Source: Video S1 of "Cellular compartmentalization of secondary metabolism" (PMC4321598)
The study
The authors review where in fungal cells the enzymes and transporters for penicillin, aflatoxin and trichothecene toxins are located, and how the products may be moved and exported. Toxisomes are their name for the structures of about 3 µm that carry trichothecene-making enzymes.

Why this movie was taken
It shows two compartments together in living Fusarium graminearum grown in conditions that induce trichothecene production. GFP-tagged Pex3, a peroxisome membrane protein, marks peroxisomes (green). TagRFP-T-tagged trichodiene oxygenase, an early enzyme of the toxin pathway, marks toxisomes (red). Spinning disc confocal, a single view: a hypha with a developing toxin-producing cell at the top and a mature one at the bottom. Fixed dashed arrows (developing cell), solid arrows and arrowheads (mature cell) were added by the authors. Scale bar 10 µm. 73 frames; no clock is printed and the frame interval is not given.

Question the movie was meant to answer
How do peroxisomes behave, and where do they lie relative to the red-labelled structures, in developing compared with mature toxin-producing cells?

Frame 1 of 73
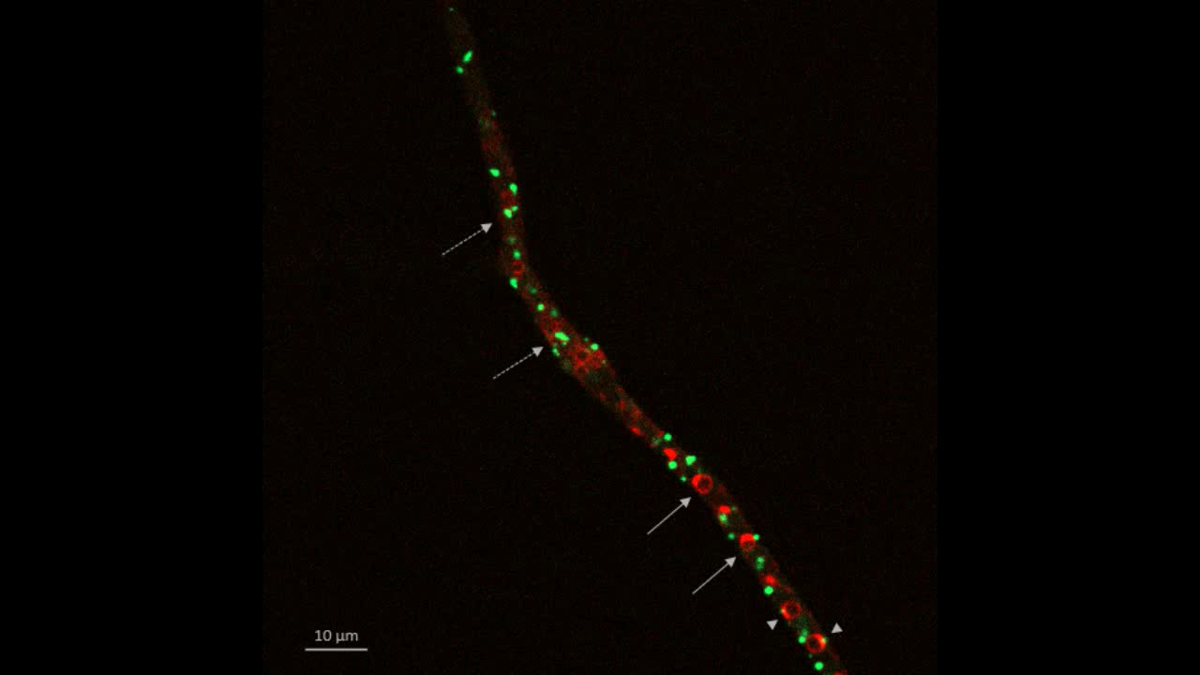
This Fusarium graminearum hypha is being reorganised for trichothecene synthesis. Trichodiene oxygenase, a membrane-bound cytochrome P450, acts early in the pathway, oxidising trichodiene made from the isoprenoid precursor farnesyl pyrophosphate. Other work finds that the enzyme accumulates in remodelled ER: its rings and crescents surround nuclei, while smaller ovoid patches do not (PMC5347122). Peroxisomes, marked by Pex3, break down fatty acids to acetyl-CoA, which could feed isoprenoid synthesis, though that link is a guess here. In other filamentous fungi only about 5% of peroxisomes make directed runs, by riding on endosomes along microtubules, and the rest jiggle (PMC5176036). The movie will test whether they roam or stay put, and whether they stay beside toxisomes, as the cell matures.

The two cells are already at different stages. In the developing cell (dashed arrows), the oxygenase is weak and spread through a mesh, probably ER, with a faint ring at the bend and brighter but still modest rings in the swelling; peroxisomes lie scattered along the cell, singly or in small clusters. In the mature cell (solid arrows), the enzyme is concentrated in bright rings about 3 µm across and compact patches. Peroxisomes sit between these, and some abut the rings, notably at the arrowheads. Because the rings take up much of the width of a hypha about 5 µm wide, crowding alone could produce such contacts; persistence over time will be better evidence of attachment.

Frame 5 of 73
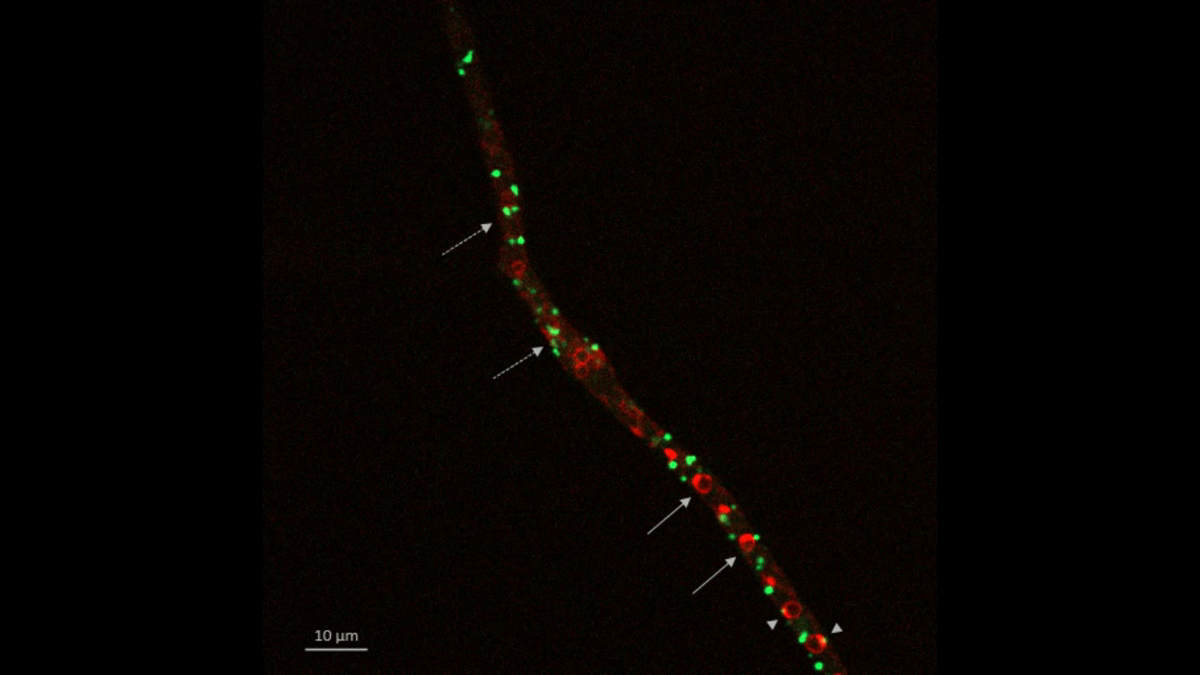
Peroxisomes in the developing cell are being repositioned over short distances, while those in the mature cell hold their places. Just above the bend, one peroxisome creeps about 2 µm away from the oxygenase ring over successive frames and ends up beside a dimmer neighbour. The cluster near the lower dashed arrow shifts by a similar distance and becomes more compact, then elongates again. Slow motor transport, ER movement or cytoplasmic drift could all do this, but neighbouring peroxisomes barely move, so bulk flow alone is unlikely. The peroxisome below the ring dims, probably by leaving the focal plane.

In the swelling, a second oxygenase ring becomes clearer beside the first. Because such rings have been shown to enclose nuclei in this fungus (PMC5347122), these are probably two nuclei wrapped in enzyme-bearing ER, one of them coming into focus; no nuclear marker is present to confirm it.

In the mature cell, the rings and the peroxisomes touching them at the arrowheads remain together, which is early support for tethering or confinement.

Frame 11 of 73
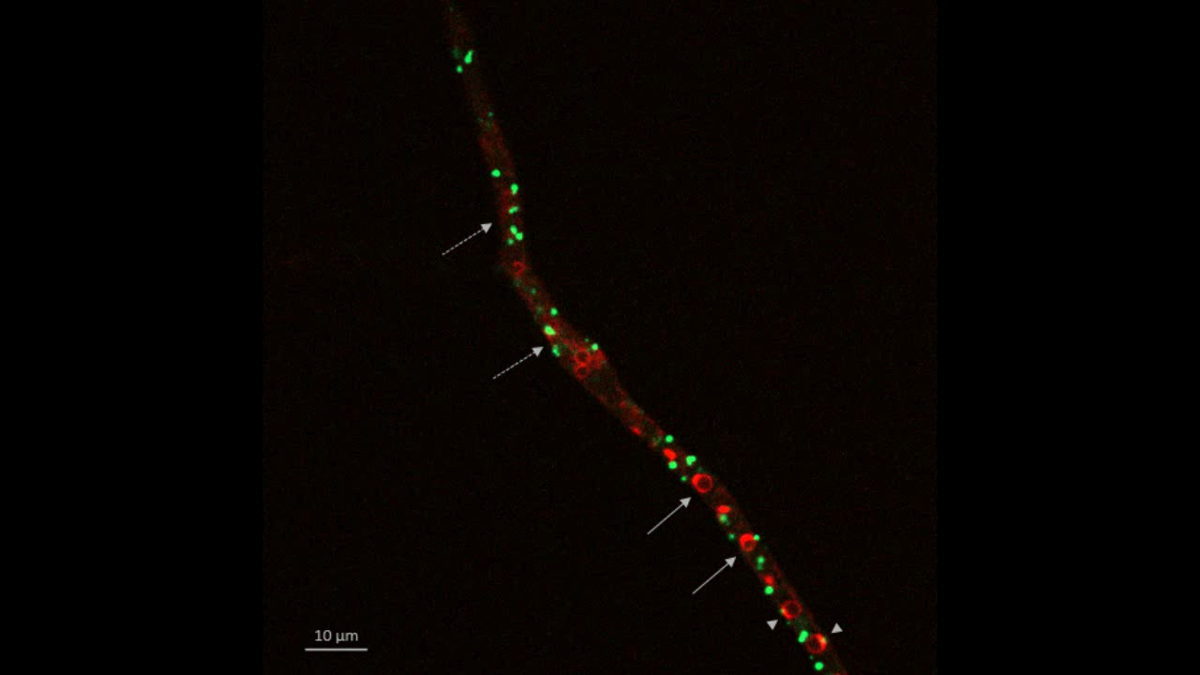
Peroxisomes in the developing cell now show stop-and-go movement. Beside the upper dashed arrow, one of two touching peroxisomes stays put for most of the interval, then leaves its partner and covers about 3 µm in two successive frames, toward the bend, joining the pair below. Its partner barely moves, so the two were separate organelles in contact rather than one. A pause followed by a directed run past stationary neighbours fits intermittent motor transport, perhaps by hitchhiking, better than diffusion or bulk flow, although a pull from moving ER remains possible. This strengthens the transport explanation offered earlier. By the lower dashed arrow, the peroxisome cluster changes shape but stays beside the oxygenase mesh.

The paired oxygenase rings in the swelling persist, as expected of perinuclear ER. That would not rule out toxisomes, since remodelled perinuclear ER is what the enzyme marks in toxin-producing cells; how far these dim rings have been remodelled cannot be read here. In the mature cell, rings and their neighbouring peroxisomes hold their arrangement, including at the arrowheads, further supporting restraint there.

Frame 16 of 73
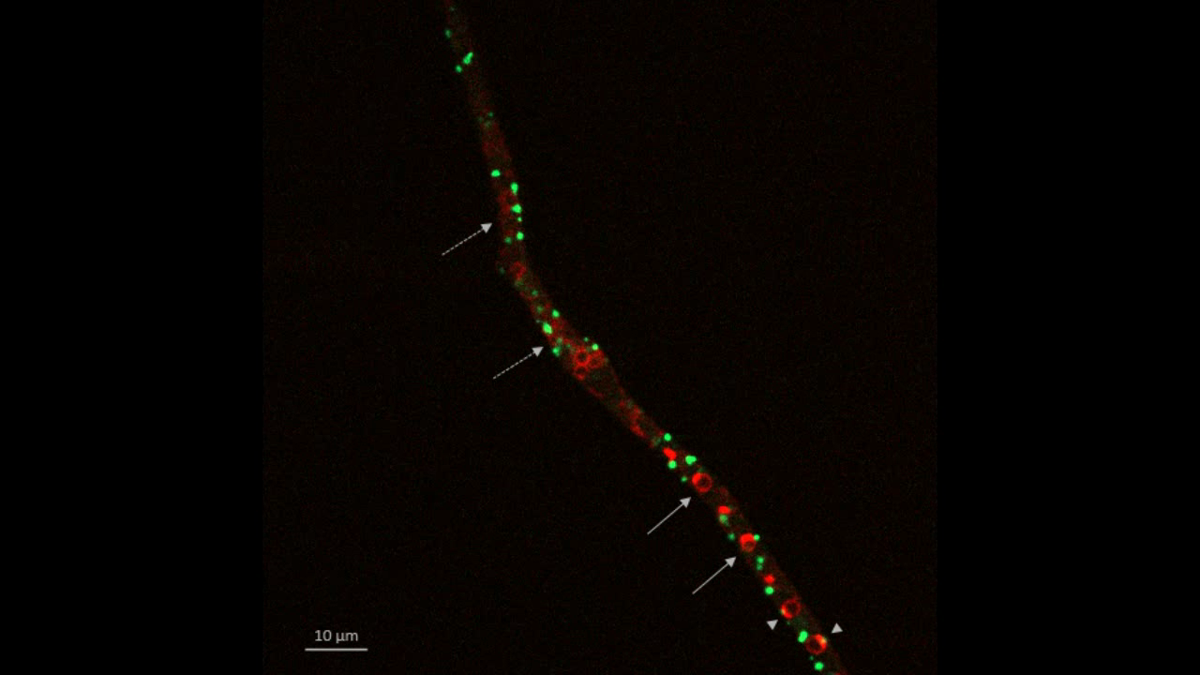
Peroxisomes in the developing cell can travel both ways along the hypha. In the cluster below the upper dashed arrow, the members first draw together; one then separates and moves away from the bend, covering about 4 µm over three frames and speeding up at the end, until it reaches the peroxisome above. Its former neighbours stay behind. This run goes opposite to the last one, though it may not be the same organelle. Nearby opposing runs argue against one-way cytoplasmic flow and fit transport by opposing motors, probably kinesin and dynein, or microtubules of mixed polarity. Higher in the hypha, a faint peroxisome probably shifts about 3 µm too, although a focus change could mimic that.

In the swelling, the oxygenase now outlines what may be a third compartment beside the paired rings; reshaped ER or a slight focus change could explain it. The mature cell's rings and adjacent peroxisomes keep their arrangement, so the contrast in mobility holds.

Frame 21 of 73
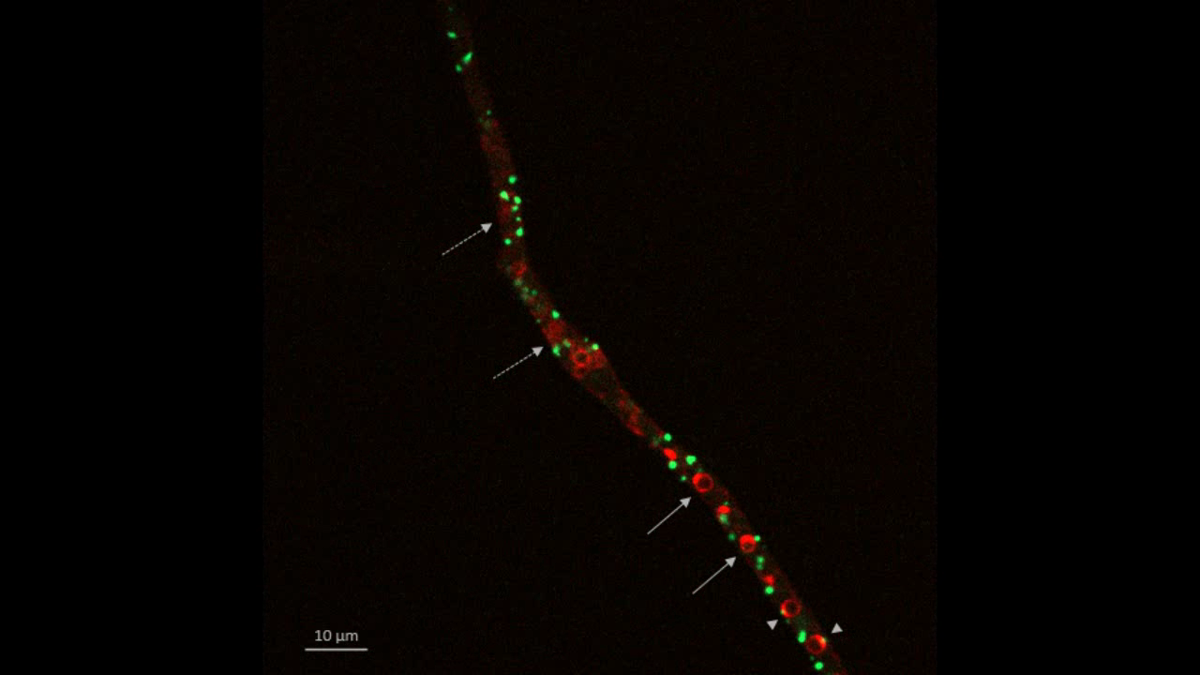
Peroxisomes in the developing cell move in opposite directions at nearly the same place, which makes bulk flow an even weaker explanation. Above the upper dashed arrow, two of them step a little over 1 µm away from the bend and then stop. The peroxisome across from them stays almost still before travelling about 4 µm toward the bend, passing a stationary neighbour. Independent motor attachment, directly or through another organelle, probably accounts for this.

The traveller stops by a faint oxygenase ring that I had not pointed out, where other peroxisomes already lie. This could be an early association with a forming toxisome, but a passing stop in a narrow hypha would look the same.

Near the lower dashed arrow, a bright peroxisome leaves a rounded oxygenase patch and most likely runs 5-6 µm toward the bend in three frames, dimming on the way as it slips out of focus. Because it dims and passes other faint peroxisomes, its identity is probable rather than certain. If the track is right, lying against an oxygenase patch for many frames does not mean that a peroxisome is fixed there. In the mature cell, peroxisomes and rings still hold their places.

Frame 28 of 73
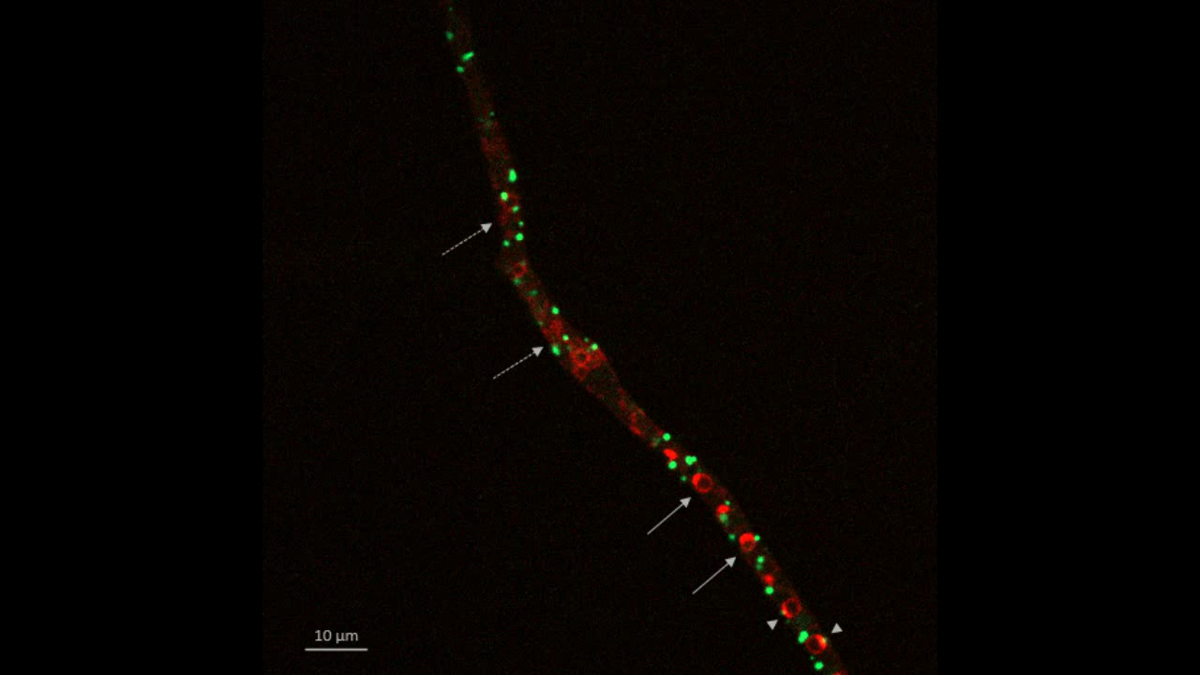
Peroxisomes in the developing cell can leave the oxygenase structures they lie beside and contact one another instead. Above the upper dashed arrow, a peroxisome on one flank of the faint ring creeps away from the bend, then speeds up and meets the next peroxisome, covering about 3 µm in all. By the end the two form one elongated body. This is probably tight contact, since peroxisomes are not known to fuse readily, although two touching organelles cannot be resolved here.

The departing organelle is not the one that had just travelled to the ring: that newcomer stays on the opposite flank throughout. Two neighbours of the same ring therefore behave differently, and the newcomer's stay keeps association with a forming toxisome possible. Others nearby shift only about 1 µm, consistent with independent motor engagement.

Just below the ring at the bend, a dim peroxisome brightens abruptly at the start of the interval; it may be the arrival of the peroxisome that ran from the lower dashed arrow, or a rise into focus. A faint peroxisome also becomes detectable at the upper edge of that ring. The clustered oxygenase compartments in the swelling persist. In the mature cell, peroxisomes at most jiggle and change outline in place, while those at the arrowheads stay against their rings, so restraint remains likely there.

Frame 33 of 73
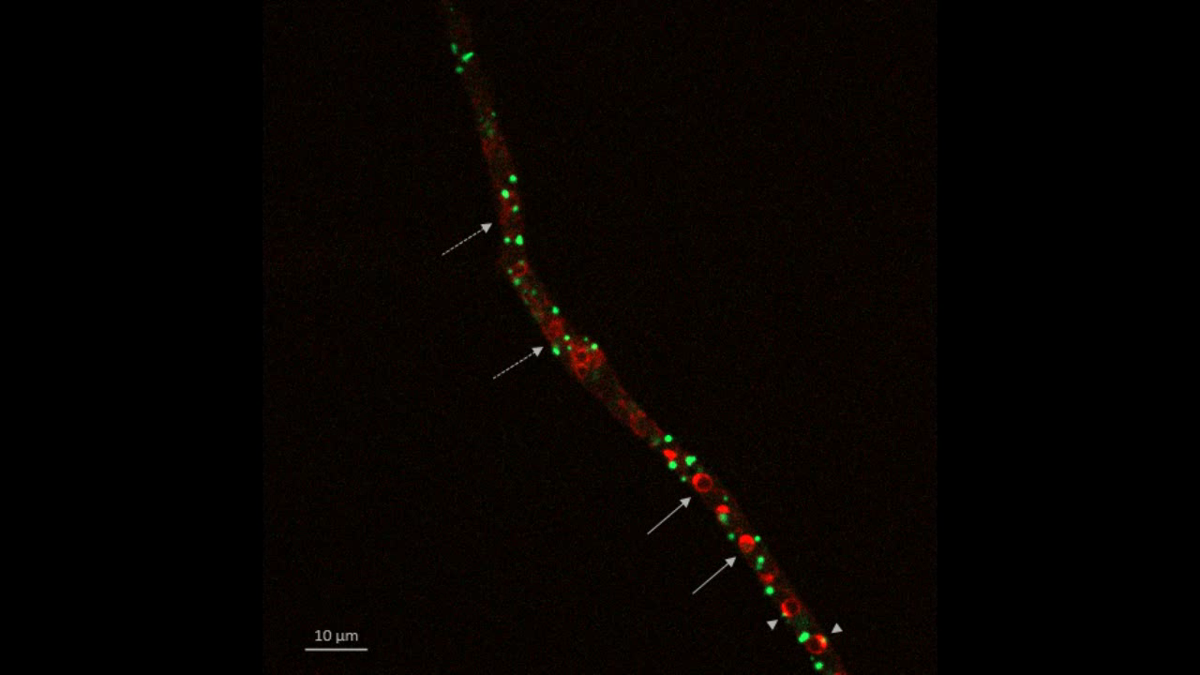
Peroxisomes in the developing cell pair up and part again, so this contact was transient. The elongated body above the upper dashed arrow separates at once: one peroxisome stays almost still while the other runs about 7 µm away from the bend in four frames, dims on the way, and stops among faint peroxisomes, probably partly out of focus. This clean separation supports my earlier reading of touching organelles rather than fusion, and the run of 1.5-2 µm in each frame is hard to explain by diffusion. Below that arrow, a small peroxisome instead creeps about 2 µm toward the bend and merges optically with a brighter one. Opposite movements a few micrometres apart again favour independent motor transport.

The faint peroxisome at the edge of the oxygenase ring at the bend persists and brightens, and a second dim one appears on the ring's flank, perhaps passing by or just coming into focus. The swelling's compartments persist.

In the mature cell, the oxygenase ring at the lower solid arrow looks more filled, probably because it tilted or the optical section caught its wall. Peroxisomes, including those at the arrowheads, still keep their places, so restraint there has outlasted several encounters in the developing cell.

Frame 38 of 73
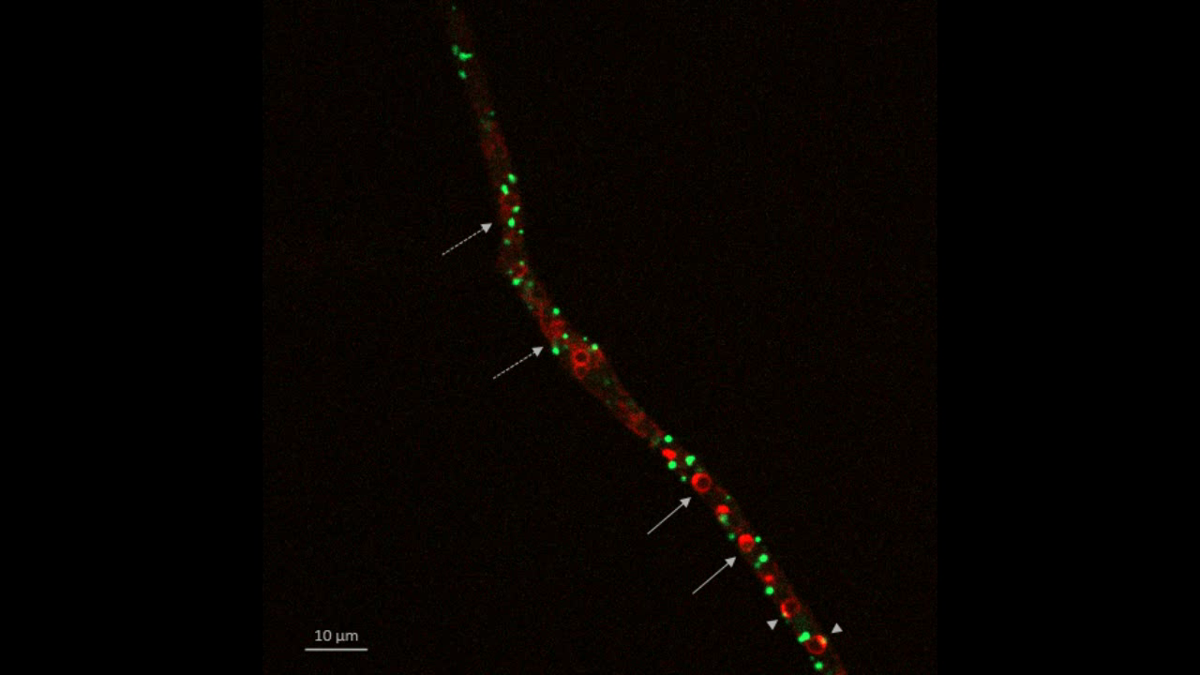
Contacts between peroxisomes in the developing cell keep proving reversible. The optically merged body below the upper dashed arrow first elongates, then divides: its brighter part moves about 3 µm away from the bend, mostly within two frames, and stops short of the next peroxisome. A small, dim peroxisome remains near the starting point, and another opposite it barely moves. This fits two touching organelles separating, with the brighter one probably picking up a motor or a moving endosome. Peroxisome fission could look similar, but the small peroxisome that joined this spot earlier makes separation likelier.

The faint peroxisome at the edge of the oxygenase ring near the bend has now stayed there for more than ten frames while others came and went, so early association is plausible. In the swelling, one ring becomes crisper, probably through slight reorientation or focus. In the mature cell, the ring at the lower solid arrow still looks partly filled, as expected if it remains tilted or slightly out of the optical section. Peroxisomes there, including those at the arrowheads, still keep their places beside the rings.

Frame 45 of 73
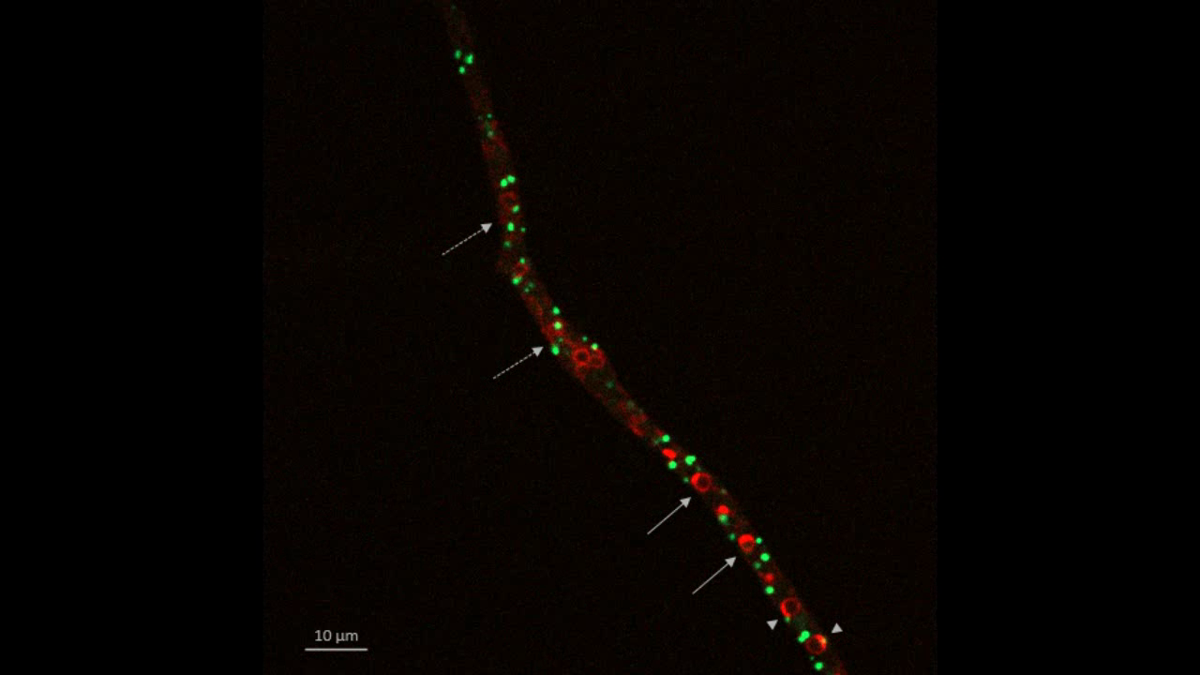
Peroxisomes in the developing cell can reverse direction individually. In the cluster near the far end of this cell, one drifts about 1.5 µm toward the bend, pauses, then moves back about 2 µm and rejoins its neighbours. It probably switches motors or carriers, though a pull from moving ER remains possible. Above the upper dashed arrow, the peroxisome that had been beside the faint oxygenase ring completes a shift of about 1 µm to meet another, and they stay paired at the ring's end.

By the lower dashed arrow, a small peroxisome holds still, then moves about 2 µm out of the swelling, ending over an oxygenase patch. A single optical plane cannot show whether they touch. At the bend, the dim peroxisome stays at the ring's edge, which strengthens the case for early association there.

In the swelling, the possible third compartment now resolves as a ring. In the mature cell, the peroxisome at the first arrowhead slips almost 1 µm along its ring without leaving it, so the contact can slide, which simple wedging explains less easily than a loose tether. A faint one farther up shifts about 1 µm. The ring at the lower solid arrow shows its dark interior again, supporting a tilt or focus change over real filling.

